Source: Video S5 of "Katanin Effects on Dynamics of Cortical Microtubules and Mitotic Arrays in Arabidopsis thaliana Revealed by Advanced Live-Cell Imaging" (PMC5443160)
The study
The authors use live-cell microscopy to compare microtubule organization and dynamics in interphase and dividing epidermal cells of wild-type (Col-0) seedlings and the ktn1-2 mutant, a knockout lacking KATANIN 1, a microtubule-severing enzyme.

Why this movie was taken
It follows the preprophase band (PPB), a ring of cortical microtubules that forms before mitosis and marks the future division plane, in a ktn1-2 epidermal cell (the paper places the continuation of this recording in the petiole). A separate movie shows a Col-0 cell for comparison. Microtubules are labelled with GFP-TUA6 (tubulin), shown in grayscale, so brighter means more labelled microtubules. Single panel, spinning disc time-lapse, 2D imaging, low laser power. The printed clock runs from 00 to 02:58:00, read as h:min:s because the matching figure is in minutes; this gives about 2.4 min per frame on average over 75 frames, though the exact interval is not stated and the recording may have interruptions. Scale bar 10 µm.

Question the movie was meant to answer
How do the organization and width of the PPB behave over time in a cell without KATANIN 1?

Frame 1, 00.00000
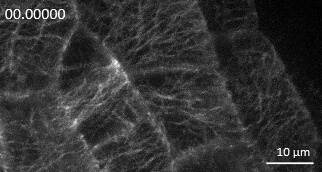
The system is the cortical microtubule network of petiole epidermis in a *ktn1-2* seedling, seen through GFP-TUA6-labelled tubulin. In interphase, plant microtubules lie just beneath the plasma membrane, where they help guide cellulose deposition. Before mitosis, cells reorganize them into a preprophase band (PPB), a cortical ring around the nucleus that marks where the new wall will later join the mother wall. In wild-type plants, katanin severs microtubules at crossovers and branch points [PMC9891169]; this pruning helps align arrays and is thought to help the PPB narrow. The movie tests how far a PPB can organize and tighten without it.

The band is already present at time zero, so its onset was missed. One cell carries bundled microtubules obliquely across its outer cortex, with tubulin concentrated where the band meets the side walls, probably because the ring turns down there and is seen edge-on. The cortex on both sides is largely depleted, as expected when microtubules leave the rest of the cell surface for the band. Yet the band is loose, roughly 5 µm wide across the cell and 6–7 µm where it meets the brighter side wall, with separate strands that branch and diverge. That could reflect missing severing or simply an early stage. Neighbouring cells keep interphase-like arrays spread over their cortex.

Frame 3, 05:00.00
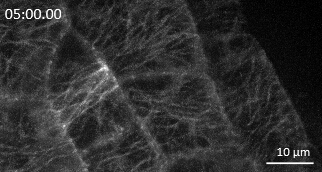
The band is reorganizing from within without tightening. Over these five minutes its microtubules become straighter and more nearly parallel, forming distinct bundles along both margins with gaps between them. A strand that curled into a small loop in the middle of the band at 3 min is no longer there at 5 min, while long strands now run more directly from one side wall to the other. Probably the misaligned polymers depolymerize by dynamic instability, while new growth along existing microtubules is captured by crosslinkers such as MAP65 proteins. Neither step needs katanin, so alignment can improve in the mutant, though a slight change in focus could also sharpen the strands.

The band still spans about 6.5–7 µm at the side wall, and some strands still branch. Alignment and narrowing therefore look separable here, but five minutes is too short to call narrowing blocked. The flanking cortex stays sparse, and neighbouring cells keep their interphase arrays.

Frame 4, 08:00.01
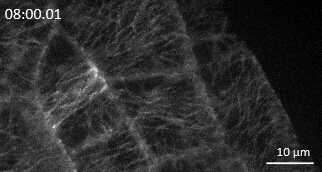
The band keeps turning over its microtubules while its outline stays put, so exchange of polymer is not yet bringing the edges together. Over these three minutes the long bundle along the lower margin persists as a thin, nearly straight track between the side walls, while strands inside the band change position and branching. Such remodelling fits dynamic instability, with new polymer growing along bundles that crosslinkers probably hold in place; single growing or shrinking ends cannot be followed at this sampling.

The band still spans about 7 µm where it turns down the brighter side wall, with a tubulin focus at each edge of that zone. Fine strands also run roughly parallel to it just outside its upper margin, so that edge is diffuse. Those outliers may be microtubules not yet removed, which would fit missing severing, but an immature wild-type band could also look like this. Neighbouring cells' arrays also look different, partly because focus shifted slightly, but remain interphase-like.

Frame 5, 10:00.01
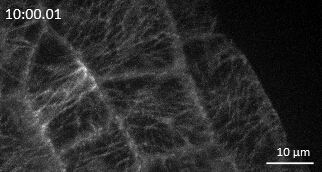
The band keeps rearranging its microtubules without drawing its edges together. Over these two minutes the branched strands inside it give way to longer, straighter ones, including a nearly continuous strand from the upper part of the brighter side wall to the opposite wall. Loss of misaligned polymer and regrowth along existing bundles would explain this, although strands moving in and out of focus could look similar.

The lower margin changes differently. Its sharp single track is now fainter and less distinct, with another strand running close beside it, so even the most persistent bundle is probably being remodelled while its position is kept. The outer strand near the far wall, beyond the upper margin, also persists, leaving that edge diffuse.

Tissue drift shifts all the cells together, but the main band still spans roughly 7 µm at the side wall. Alignment has improved over these two minutes without visible narrowing, which is too short to show whether narrowing is blocked or merely slow without katanin.

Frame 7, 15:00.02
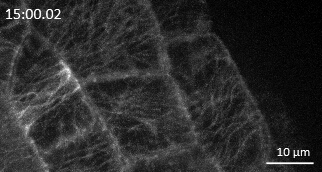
The band keeps exchanging and regrouping its microtubules, but order gained at one moment is partly lost at the next. At 12 min two nearly straight, parallel strands run along the lower margin; by 15 min the lower strands are wavier and converge partway across the cell. Near the far wall, a strand in the upper part of the band now bends into a small arc. Alignment thus fluctuates, though a focus change may contribute to the altered strand pattern.

Convergence probably reflects bundling by crosslinkers, which does not need katanin. Bent or branching polymers that persist would fit missing severing at crossovers, but individual crossovers cannot be resolved here.

Tubulin remains concentrated at both edges of the band along the brighter side wall, about 7 µm from outer limit to outer limit, and fine strands persist beyond the upper margin. The anchoring region thus holds its position and width while the polymer between turns over, with no narrowing after 15 minutes.

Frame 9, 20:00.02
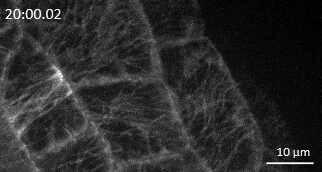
The band's microtubules straighten again while its attachment zone stays as wide as before, supporting the view that alignment fluctuates separately from narrowing. The small arc near the far wall flattens by 17 min, and by 20 min long, nearly parallel strands occupy that upper region. Along the lower margin, two strands still run close together and rejoin. Bent polymer was probably lost and replaced by growth along existing bundles, although straightening or a focus shift could look the same.

Tubulin stays concentrated at the same places on both side walls, so the cortex there probably keeps stabilizing or capturing microtubules as the strands between rearrange. The zone at the brighter wall still spans about 7 µm.

Below the band the cortex remains sparse, but a short oblique strand near the cell's lower end persists from 17 to 20 min, so clearance is incomplete.

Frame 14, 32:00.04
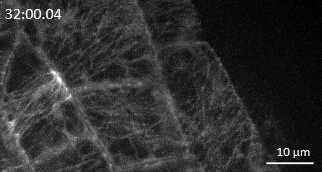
The band loosens part of its interior into a finer, hazier meshwork, while its lower margin is disturbed only at the end of the interval. At 22 min heavy strands run along the lower margin. At 27 and 29 min much of the interior is a hazier sheet of fine strands, yet bundles along the lower side still cross most of the cell. At 32 min the lower bundle is a short bright stub at the wall that bends into a diffuse patch below the band, with fainter strands continuing toward the far wall. Interior bundles have probably come apart into thinner ones, and the lower bundle may have kinked or partly depolymerized. A slightly deeper focus could also blur them, and a single time point cannot show that the margin is lost.

Above the band, the sparse strands seen at 20 min are fewer by 29 to 32 min, so microtubules can be removed there without katanin, probably by depolymerization. Below it, clearance remains incomplete, with faint strands and patches between the band and the cell's lower end.

The attachment zone at the bright side wall still spans about 7 µm. Clearing of surrounding cortex and narrowing of the band therefore appear separable, with no tightening after 32 minutes.

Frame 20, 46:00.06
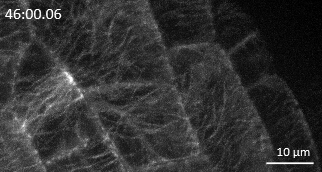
The band restores its lower edge without becoming narrower. The stub seen at 32 min has given way by 34 min to a straight strand running from the bright wall toward the far side, so that disturbance was brief. The edge then firms up from 39 min, and by 46 min a bundle runs almost continuously to the bright spot on the opposite wall. Distinct, roughly parallel strands also return inside the band, beginning at 34 to 36 min. New growth along older polymer, held by crosslinkers, probably rebuilt the margin, although the focal plane has shifted in the tissue too.

Below the band, fine strands run from its lower edge toward the cell's lower end at 41 and 44 min and are fainter and rearranged by 46 min. They may be cortical microtubules growing out of the band and then shrinking. The cortex above stays nearly clear.

The attachment zone still spans about 7 µm, no clear change from before. Without katanin, this band can define an edge while staying wide.

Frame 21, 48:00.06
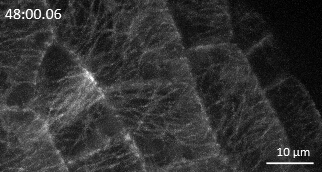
The band redistributes its polymer again, trading a few separate bundles for a denser set of fine, nearly parallel strands, much as it did around 30 min. The gaps between strands seen at 46 min are partly filled by 48 min, and the lower margin, then an almost continuous bundle, is again clear mainly near the bright wall and softer farther across. New growth between existing bundles, along with partial loss of those bundles, could produce this. However, the field was displaced between the two frames and neighbouring arrays also look different, so some of the change is probably focal.

At the upper margin, one strand now stands out as it arches away from the main group, leaving a sparse gap. It may be an outlier not yet removed or drawn into the band. Fine strands below the band are rearranged but still present, so clearance there remains incomplete.

The attachment zone still spans about 7 µm, so closer packing inside the band has not drawn its edges together.

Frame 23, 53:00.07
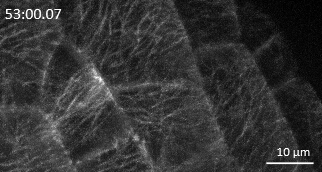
The band loosens, as polymer spreads out from its lower side instead of being drawn in. The dense parallel set seen at 48 min separates by 51 min into distinct strands with gaps. Short strands then leave the lower margin at a steeper angle, and by 53 min longer ones extend well into the cortex below. This supports the earlier idea that microtubules grow out of the band, probably by branching nucleation or by failing to be captured by neighbours. Without severing, such branches may persist longer, but no branch points or growing ends are resolved, and a focus shift could also reveal strands already there.

The arching outlier at the upper margin is gone by 51 min. Strands there now run obliquely, and one is hooked near the far wall at 53 min, so individual misfits are replaced while the edge stays ragged.

Tubulin at the bright wall still spans about 7–8 µm, within measuring error of before. The band therefore remains anchored and wide, and its order still fluctuates after 53 minutes.

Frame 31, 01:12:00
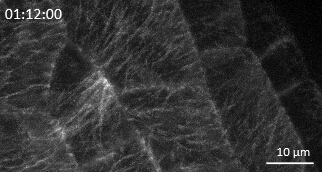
The band first clears its lower flank, then splays again: its strands draw together at the bright side wall and fan out across the cell. The escaping strands seen at 53 min persist to 58 min, and one arcs out of the band at 60 min. By 65 min most are gone and the lower margin is sharp, so stray polymer can be removed without katanin, probably by depolymerization. From 68 to 70 min new strands dip steeply from the wall, and by 72 min a long one reaches well into the cleared cortex.

Tubulin at that wall still spans roughly 7.5 µm at 70 min, but at 72 min it is concentrated within about 6 µm. This is the first hint of tightening, yet it is local and abrupt, so a focus change could explain it. Crosslinking could gather strands at their anchorage while their free parts diverge; without severing, such misaligned strands may last longer. Across the cell the band remains loose, its upper part near the far wall now fainter.

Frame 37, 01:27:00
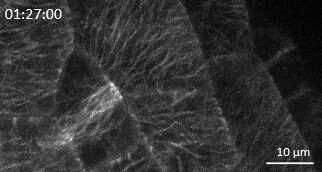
The band now tightens its attachment and realigns, so without katanin it can still draw together, late and incompletely. At 75 min strands still splay steeply from the bright side wall into the cortex below. They thin out by 77 min, and from 80 to 84 min long, nearly parallel strands run from wall to wall, with only a few short outliers beneath. Tubulin at the bright wall, about 6 µm across at 72 min, now forms a compact bright line of roughly 4–5 µm that persists from 80 to 87 min. The tightening hinted at then was therefore probably real rather than focal.

Stray microtubules probably depolymerized while crosslinkers gathered and aligned the rest, routes that do not require severing. Yet the band's free span narrows less than its attachment: by 87 min strands again branch and diverge along its lower side.

From about 77 to 80 min a curved tract of tubulin also continues past the bright spot at the far side, beneath the neighbouring cell. It is probably the same ring following a sloping side wall as the tissue tilts or focus deepens, not new band.

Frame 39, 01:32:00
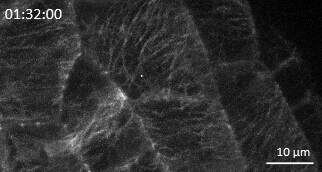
The band keeps its tightened attachment while its free span loosens again. The compact tubulin focus at the bright side wall is now only about 3 µm long. Across the cell, though, strands spread roughly twice that wide. By 89 min the main lower bundle bends sharply just before it reaches that wall, and finer strands fan out beneath it. By 92 min the interior is fainter, and a curved strand bows out from the far-wall attachment, arcing back toward the bright wall below the focus. Beyond the far side, the tract that continues beneath the neighbour now ends bluntly, about 2.5 µm wide, as a ring would look where it drops down a sloping side wall out of focus.

Microtubules are probably held together at both anchorages by crosslinkers or cortical stabilization, while polymer between them grows away, buckles or separates. Bowed strands would persist more easily without severing, but no severing or growing ends are resolved. Neighbouring arrays dim and change too, so a focal shift probably explains part of the fading, and real band disassembly cannot be inferred.

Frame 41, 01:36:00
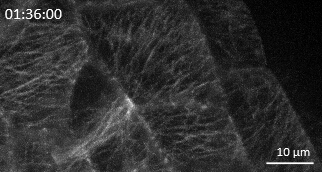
The band realigns within four minutes, so the loosening at 92 min was a fluctuation and not the start of disassembly. By 94 min fine, dense strands refill its faint interior, though several still dip steeply from the bright side wall. By 96 min most run as nearly parallel bundles toward the far wall, and the bowed strand has gone. The free span is now roughly 4–5 µm wide, closer to the 3–4 µm tubulin focus at the bright wall, so tightening extends beyond the anchorage for now.

Stray polymer probably depolymerized while new growth was captured along existing bundles, with the stable anchorages serving as guides; none of this needs severing. Neighbouring arrays also come into sharper view, so focus probably explains part of the recovered brightness, but less readily the changed strand directions.

The band remains imperfect. Its bundles separate and rejoin, and faint strands persist beneath it near the bright wall. Without katanin, alignment is evidently possible, but so far it has not stayed stable.

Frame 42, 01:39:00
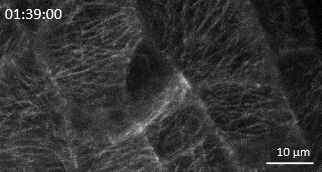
The band packs more of its tubulin along its lower margin, continuing the realignment seen at 96 min, but it does not clearly narrow as a whole. By 99 min, the separate bundles that crossed the cell have largely given way to one prominent bundle. It leads from near the bright side wall to a brighter concentration near the far side, while a diffuse haze remains on its upper side. Crosslinkers could have zipped neighbouring bundles together, or the upper strands may have shortened while polymer was added to the lower one. Neither route needs severing.

The tissue shifted between these frames, and the upper strands blur while the lower bundle stays sharp. A tilted or deeper focal plane could therefore explain part of this apparent gathering.

Tubulin at the bright wall still spans about 4 µm, and a short strand still dips steeply from it. The anchorage thus keeps its width while the free span rearranges, and misaligned polymer remains beside it.

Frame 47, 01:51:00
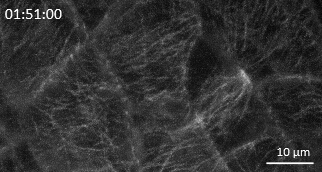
The band first gathers along its lower margin, then comes apart into separate strands, so the single bundle of 99 min was a passing state. That bundle is sharpest at 101 min and still clear at 104 min, with only faint strands in the cortex beneath. By 106 min fine parallel strands refill the band's upper part, and by 108 min several distinct bundles run side by side. At 111 min they bow apart across roughly 7 µm, with one curving steeply down from the bright side wall, yet they still converge on a compact tubulin spot at the far side.

Crosslinkers probably held the lower bundle briefly, before new growth and unzipping redistributed its polymer. A focus shift may contribute to the later dimming, but hardly to the new bowed courses. Tubulin at the bright wall still spans only about 4–5 µm. The anchorages thus stay gathered while the free span relaxes. Without severing, diverging strands may persist longer, though severing itself is not visible here.

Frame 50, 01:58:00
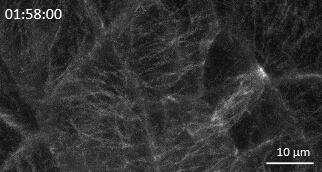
The band draws its free span together again, first shedding outliers from its upper side and then packing the remaining strands more closely. At 111 min the strands bowed widely apart, and at 113 min one still arches far above the main group. By 116 min that arch has gone and denser, nearly parallel bundles run between the anchorages; by 118 min most polymer lies within roughly 5 µm, with mostly dark cortex on either side. The splaying was therefore another reversible fluctuation.

Arching microtubules probably depolymerized, while new growth was captured along the retained bundles, neither of which needs severing. Focus may add to the brightness, but explains the missing arch and changed outline less well.

Tubulin at the bright wall still spans about 3–4 µm, although its brightest core is more compact by 118 min, probably reflecting tighter gathering there. Strands still diverge along the lower margin, so the band remains uneven without katanin.

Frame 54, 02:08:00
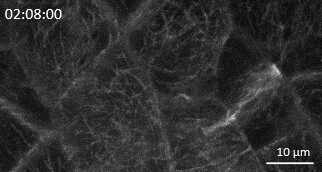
The band gathers toward its far side while its free span keeps shuffling polymer, so it becomes a wedge more than a uniformly narrow belt. By 120 min its strands run straighter and converge there. At 123 and 125 min, strands on the lower side still bow away across a sparse gap, keeping the middle about 5 µm wide. By 128 min they have faded and one prominent bundle crosses the cell within haze. Crosslinkers may have zipped strands together as outliers depolymerized. Neighbouring arrays also look different, so a deeper focus probably exaggerates this, as it may have at 99 min.

From the convergence point, the blunt-ended tract seen on and off since about 90 min still continues beneath the neighbour, now about 2 µm wide at its end. Its return in the same place and the way it joins the band support its being the same ring on a sloping side wall, though a neighbour's own microtubules are possible.

At the bright wall, tubulin still spans about 4 µm. Without katanin, tightening is thus possible but uneven around the ring.

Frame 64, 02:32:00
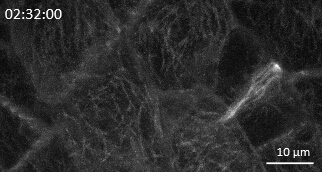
The band reaches its tightest, best-aligned state so far, and its tapered form now holds. From 132 to 135 min one bundle dominates its upper side while fainter strands fan into the cortex below. At 140 min the strands still open in a V toward the bright side wall. By 144 to 149 min they run more nearly parallel, within about 4 µm near that wall and about 2–2.5 µm at the far side; by 152 min gaps reopen between bundles near the bright wall. Tubulin at that wall is now about 3 µm wide. Crosslinkers probably packed the retained bundles as stray polymer depolymerized, neither of which needs severing.

A faint haze begins to appear along the lower side next to the bright wall at 149 to 152 min, while the cortex farther toward the cell's lower end stays dark. It could be stray cortical polymer or microtubules deeper in the cell, near the nucleus.

The tract beyond the far side keeps its blunt end through 147 min, fades at 149 min and is essentially gone at 152 min. If it followed the sloping side wall, a shallower focus would hide it, though real loss is possible.

Without katanin, narrowing is evidently slow and uneven, not abolished.

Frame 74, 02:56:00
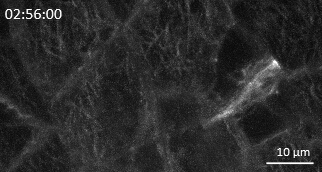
The band stays gathered at both ends while a second set of microtubules builds up beside it, probably around the nucleus that the band encircles. After 152 min haze and fine strands thicken along the band's lower side next to the bright wall; signal there, relative to the band, more than doubles between 147 and 164 min and stays high. A thin loop lifts off the upper side at 159 min, and by 176 min short, curved and branched strands flank the main bundle on both sides over about 6–7 µm. The main bundle still crosses the cell between them, only 2–4 µm wide in its far part, and tubulin at the bright wall spans about 3–3.5 µm.

These strands form a compact patch of nuclear size and do not run from wall to wall, which fits perinuclear microtubules better than a splaying band. In the companion Col-0 cell, tubulin likewise gathers around the nucleus beside a narrow band before mitosis. Band microtubules that stray and linger for want of severing remain an alternative, because nucleus and depth are not marked.

The blunt tract beyond the far side is faintly back at 154 min and clear by 159 min, so its absence at 152 min was probably focal. No spindle is visible yet.

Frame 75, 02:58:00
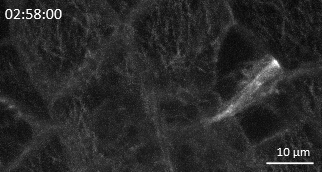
The band ends the recording as a compact wedge with probable perinuclear microtubules still gathered on both sides of it, as expected of a cell approaching mitosis, although no spindle has formed. The sparse gap below the main bundle at 176 min is now largely filled by fine strands, while the short branches along its upper and lower flanks are slightly fainter but not gone. Turnover of microtubules near the nucleus would explain this; neighbouring arrays changed too, so part may be focal.

Tubulin at the bright wall remains gathered within about 3 µm, compared with 6–8 µm during the first 70 minutes. Over three hours, then, this cell without katanin narrowed its band, most durably at that anchorage and at the far side, while the span between repeatedly aligned and splayed for about the first two hours. In the companion Col-0 movie the attachment is only about 3 µm wide from the start. That suits a role for severing in quick, even narrowing, but it is one cell of each genotype and neither band's onset was recorded. The breakdown of this band and the eventual division plane lie outside this recording.

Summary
The preprophase band gathers cortical microtubules into a ring that predicts the division plane. In this *ktn1-2* cell it is already present at time zero, loose and branched, about 5 µm wide across the cell and 6–7 µm at its attachment to one side wall. During the first 70 minutes its strands repeatedly align, branch and spread while the attachment stays about 7 µm wide, and strays keep reappearing below the band. Between 72 and 87 min tubulin at that wall gathers into about 4–5 µm, and by about 140 min into about 3 µm. The free span keeps fluctuating: it splays at 92 and 111 min and closes by 118 min. From about 130 min it forms a stable wedge, about 2–3 µm wide at the far side and 4–5 µm near the bright wall, tightest at about 149 min. Signal then builds on both flanks near the bright wall until 176 min. This is probably microtubules gathering around the nucleus, not the band splaying: in the continuation (Video S6) the same region resolves within 8–10 min into a cage around the nucleus, the band is nearly gone at 12 min and a spindle is present at 15 min. Depolymerization, new growth and crosslinking probably drive the band's changes, and none requires katanin. Missing severing may let misaligned polymer linger, but no severing or individual ends were resolved.

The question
The movie answers well for this one cell. Without KATANIN 1 the band stays wide and disordered for more than an hour, then narrows late and unevenly. Its anchorage at the bright wall is about 7 µm wide at 20 min, begins to tighten at 72 min, and is about 4–5 µm at 111 min and 3 µm at 178 min. The free span bows to about 7 µm at 111 min, then holds a wedge from about 130 min. Narrowing is therefore not abolished but slow, and order is unstable for about two hours. In the Col-0 movie (Video S4) the attachment is about 3 µm wide at the start and 2–2.5 µm before the band disappears at about 62 min. The mutant band thus starts wider and takes far longer to approach that width. In *lue1*, another *katanin1* mutant, root PPBs were sometimes incomplete, loose or split into several rings (PMC7296145). Neither band's onset was recorded, the two cells may have started at different stages, and drift and changing focus limit width measurements.

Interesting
First, the anchorage narrows earlier and more durably than the free span (compare 92 and 111 min). Cortical division-site proteins may hold microtubules more firmly there, although a side wall seen edge-on also concentrates signal. I am moderately confident. Imaging tubulin with POK1 or TAN1 in z-stacks would test it.

Second, the lower edge of the attachment zone lies at the junction with a neighbour's cross wall at 20 min, but sits clear of it, by roughly 2–3 µm, late in the movie; the new wall at the end of Video S6 also meets the side wall a few micrometres from that junction. Narrowing may favour the side away from the junction, as plant cells often avoid four-way junctions. Confidence is low, because focus differs; a wall marker and 3D tracking in many cells would test it.

Third, perinuclear microtubules probably build up for about half an hour (149 to 178 min) while the band persists, and the band then goes within about 15 min. The Col-0 cell also shows nuclear tubulin from about 35 min while its band lasts to about 62 min. Late narrowing without katanin may therefore be tied to progress toward mitosis more than to elapsed time. I am moderately confident of the perinuclear identity and unsure of the link; nuclear and cell-cycle markers imaged in z-stacks would test both.

